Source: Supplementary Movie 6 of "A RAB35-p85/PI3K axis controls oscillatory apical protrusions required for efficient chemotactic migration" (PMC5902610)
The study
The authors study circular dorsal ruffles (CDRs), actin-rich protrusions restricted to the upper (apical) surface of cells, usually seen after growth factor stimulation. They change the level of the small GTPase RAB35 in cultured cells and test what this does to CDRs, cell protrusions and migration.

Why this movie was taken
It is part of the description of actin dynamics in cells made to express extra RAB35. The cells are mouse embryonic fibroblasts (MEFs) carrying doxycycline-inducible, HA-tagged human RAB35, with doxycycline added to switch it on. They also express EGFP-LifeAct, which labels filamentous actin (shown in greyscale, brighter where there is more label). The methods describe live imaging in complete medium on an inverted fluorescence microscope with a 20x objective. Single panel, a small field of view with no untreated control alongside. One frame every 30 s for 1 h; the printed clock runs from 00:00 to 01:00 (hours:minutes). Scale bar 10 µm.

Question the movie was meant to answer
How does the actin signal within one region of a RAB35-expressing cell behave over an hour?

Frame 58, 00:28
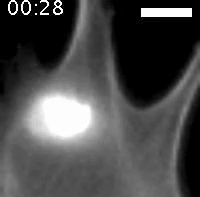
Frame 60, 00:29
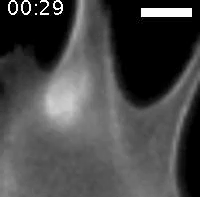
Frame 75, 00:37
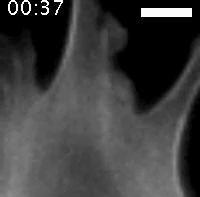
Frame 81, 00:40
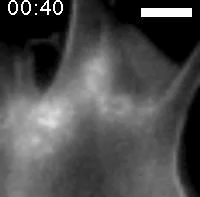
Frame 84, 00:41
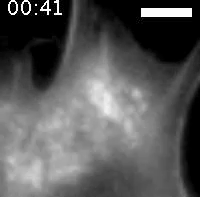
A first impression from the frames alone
Dense masses end through a common intermediate: a smooth, evenly dim disc that keeps most of its outline, then vanishes within about 30–60 s. Seen: three separate losses (frames 60, 98 and 107) pass through a rounded, unsaturated, fairly uniform or mottled disc of about 5–11 µm inside the former footprint. No ring narrows and the border does not steadily erode. Frame 16 shows a smaller, later-looking remnant of the first mass. Established: branched actin can be cleared quickly by severing, and CDRs normally end by contraction and closure. Inference: once compact, the whole mass may switch to disassembly almost synchronously, as if assembly is turned off throughout it and not only at its edge. Internalisation of the folded membrane, a lift out of focus, or shedding of the mass could also give a sudden in-place fade. The step is sampled by only one or two frames per event.

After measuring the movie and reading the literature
Closed actin ruffles often fade in place
In one mouse cell with extra RAB35, three of five bright actin masses on the cell's upper surface faded across most of their width within about a minute, while one clearly shrank as it went and one could not be judged.

The test that would settle the cause, fast volumetric imaging with membrane and uptake markers, cannot be run on this movie, and one of five endings goes against the proposed common step. What can be asked is whether the light fades in place.

The cell repeatedly raises actin-rich folds on its upper surface. Each starts as a growing patch, becomes a dense mass and disappears. Five masses end in or leave this movie. In three of them (around frames 60, 98-99 and 107) the mass dims at nearly full width. The cleanest, at 48-49 min, is nearly unclipped: from frame 98 to 99 its signal falls to 0.40-0.48 at every radius out to 8 µm, with the pattern kept pixel by pixel (correlation 0.95). The other two start from clipped white. Fitting each later frame, brightened and clipped, to the one before favours full size in both; the clean event allows up to 15% shrinkage in its last step; 30% fits worse in all three. Simulated defocus broadens a mass; these do not broaden, and summed light is lost.

The first mass shrinks: half-height radius 6.3, 5.0, 2.7 µm in frames 14-16, best fitted over two steps by 45% shrinkage, although clipping hides its core. The fifth is cut by the frame edge and drifts, so it is undecided. Profiles are domes rather than even discs. The 'intermediate' is one or two samples of a continuous fade, not a proven state.

In Movie 4, rings in a RAB35-expressing cell close to filled balls, and three inspected endings then leave a faint patch of similar width for one frame; that is by eye. In Movie 5 a closed mass loses only about a fifth of its peak in 2.5 min, so the speed varies. That Movie 6 masses have also closed is inference.

The source paper says the waves expand and enclose and that vesicles follow closure. Fig. 3d plots the falls in intensity, not their shape; Fig. 9 and the supplementary legends add nothing on endings. The nearest paper, PMC5481797, describes rings that contract and collapse and leaves the last stage outside its model; PMC8590015 describes actin lost from newly formed macropinosomes. What remains is a small detail: how actin leaves in the last minute, in 3 of 5 events of one cell.

Whether assembly stops everywhere, filaments are severed, or a tall fold flattens or is taken in is untested.

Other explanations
1. Inward erosion or ring narrowing hidden by clipping. For: A; 30 s sampling; up to 15% radial shrinkage per step allowed in C. Against: 30% or more shrinkage fits worse in B, C and D. About 0.15 for B-D, about 0.6 for A. A is not certain either: its step 14 to 15 fits none and 15% equally, and its rim and clip-corrected core may have faded alike.
2. Flattening, internalisation or sinking of a tall folded mass; widefield sums height, so height loss looks like dimming. For: the paper reports vesicles after closure. Untested: no membrane or dextran channel in this movie. About 0.25, overlaps the main reading.
3. Defocus or lift. Against: summed signal falls about sixfold, B frame 60 to 61 (281k to 44k), without widening; simulated flux-conserving defocus broadens. Cell edges look sharp by eye, not measured. About 0.03.
4. Shedding from the cell. Nothing detached was seen in the frames viewed. About 0.02.
5. Bleaching or display rescaling. Against: neighbour D stays saturated while C fades; a right-hand cell region is steady (88 to 94 in frames 59-61, 107 to 105 in 97-100). About 0.01.
6. The smooth disc look as clipping plus blur. True before the fade; frames 60, 98, 99 and 107 are unclipped.

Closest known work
All opened, read by passages.
- Nearest: PMC5481797, CDRs as bistable fronts. Same: CDRs contract, collapse, 'the ring shrinks and disappears', macropinosomes follow. Differs: an inward-moving front; the last stage is stated to be outside the model. What is left as new: the spatial form of the last minute, 3 of 5 masses dimming at nearly full width.
- PMC8590015, Phafin2: Lifeact coat peaks briefly on newly formed macropinosomes and is lost. Differs: single vesicles, some leaving through gaps in the coat.
- PMC4289068: CDR cycles, extrapolated speed 0.13 µm/s just before closure, wave annihilation; contour dynamics only.
- PMC8042924: dorsal ruffles need continuous Rac1 activation; ending not measured in passages read.
- PMC7614961: Dictyostelium cups close when domain expansion stalls.
- PMC3080874: MEF CDRs insensitive to myosin II inhibition; wave model.

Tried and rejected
- Texture loss as a focus test: contrast/mean 0.037, 0.030, 0.030 in frames 97-99, but at the level of background by frame 99, so not used.
- Radial fits in Movie 4: distorted by cell-edge motion and uneven background; the repeat rests on images.
- A distinct shared 'dim state': rejected, one or two samples of a continuous fade, differing in brightness and width.
- My first reading of A as plain erosion was softened by a check, because clipping hides its true core.
- Fast imaging, membrane marker, dextran and cofilin or Arp2/3 tests: needed for mechanism, cannot be run here.
- Seven searches returned no paper describing this fade; full texts beyond those opened were not checked.
- A folder other12, not opened by me, was not used.

